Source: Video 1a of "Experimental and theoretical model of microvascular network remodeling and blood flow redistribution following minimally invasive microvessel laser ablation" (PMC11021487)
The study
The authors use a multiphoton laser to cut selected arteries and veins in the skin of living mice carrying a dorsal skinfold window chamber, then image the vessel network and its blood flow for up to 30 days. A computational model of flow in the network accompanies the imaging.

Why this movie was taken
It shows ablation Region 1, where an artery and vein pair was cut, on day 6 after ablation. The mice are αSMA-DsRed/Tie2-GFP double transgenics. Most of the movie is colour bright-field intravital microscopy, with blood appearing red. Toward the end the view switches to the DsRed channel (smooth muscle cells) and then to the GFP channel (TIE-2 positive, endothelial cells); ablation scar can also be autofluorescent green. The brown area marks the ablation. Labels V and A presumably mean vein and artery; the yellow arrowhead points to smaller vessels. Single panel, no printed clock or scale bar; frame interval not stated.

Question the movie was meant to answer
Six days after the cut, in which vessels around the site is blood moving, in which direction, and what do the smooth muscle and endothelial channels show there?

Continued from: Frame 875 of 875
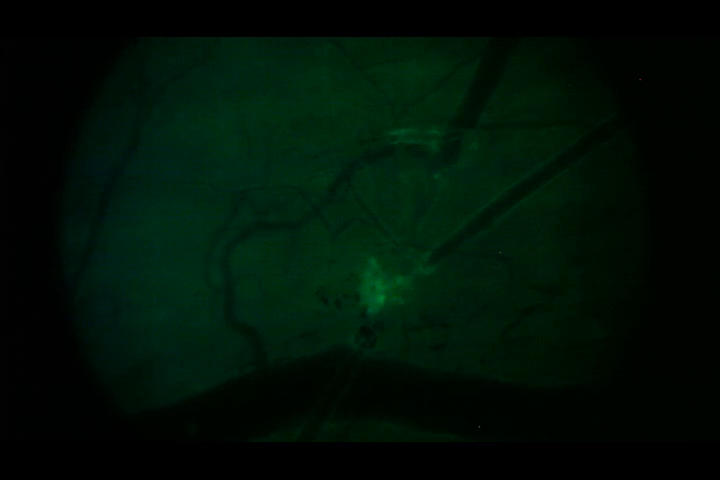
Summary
Arteries wrapped in smooth muscle feed this skin network and thin-walled veins drain it; when a trunk is cut, blood depends on side branches. At day 6, the bright-field view (frames 1–661) shows blood streaming down the labelled artery toward its cut tip, and down the cut vein to its last branch. From that branch a winding vessel reaches the large vein, probably a venous detour. Layout and calibre stay steady, so rerouting was already established.

In DsRed (about frames 663–755), αSMA-positive walls follow the artery to its tip, continue along the cut vein's tail, and coat both a slender vessel running into the tip and the tube crossing the large vein, probably the feeding side of the cut artery. The detour shows little signal. In GFP (readable from about frame 773 to 875), blood-filled lumens look dark, thin edges flank the artery, and the scar glows irregularly without a lumen. Neither trunk visibly bridges the scar. Most apparent changes came from focus, exposure and channel switches.

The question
The movie answers most of this. Red-cell bands move from the edge of the field to the artery's tip throughout bright field, about a tenth of a lumen width per frame, and still do so in GFP (frames 815–875). The authors call the flow distal to the cut reversed and say it supplies the tissue beyond the kinked network; the direction seen here fits, with collaterals outside the field as the source. Cells in the cut vein move toward its last branch, and cells in the thin companion vessel move into the detour (frames 190–345 and 520–661). The detour's own cells are not reliably resolved, so its flow into the large vein follows from the vein that feeds it and agrees with the authors' reading of the arrowhead vessels. Direction in the slender arteriole and in the tube crossing the large vein is not resolved; the vein's tail shows no directed movement. Frame 755 shows smooth muscle coats on both cut trunks and no coated bridge. Frames 795 and 875 show probable endothelial edges on the artery, but weak GFP and possible scar autofluorescence leave endothelium at the cut uncertain.

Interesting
1. The vein's αSMA-positive walls extend beyond its last branch, where little blood is visible and none is seen moving (frames 441, 755). The wall may outlast perfusion, leaving a collapsed, clotted or plasma-filled segment. Confidence is moderate for the mismatch, low for its cause. Intravenous fluorescent dextran, platelet or fibrin labelling and later sections could distinguish these.

2. A broad artery flows toward a cut end where only a slender coated vessel appears to take the blood (frames 331, 663, 875). In a later movie of this site (by file order, day 20) that vessel clearly joins the artery, and a channel reconnects the artery across the scar. Reversed flow may have kept the segment open until then. Confidence is high for the direction, moderate for the outlet. Closing the slender vessel should stop flow in the artery; multiphoton stacks with tracked red cells would measure how much it carries.

3. The winding detour shows little αSMA, while nearby slender vessels are coated (frames 441, 755). It could be an enlarging venule not yet muscularised, though depth may dim it. In the later movie a much wider winding vein takes this route, which fits continued outward remodelling. Confidence is moderate for the growth, low for the lack of muscle at day 6. Serial imaging of diameter, flow and αSMA from before ablation to day 30 would test this.

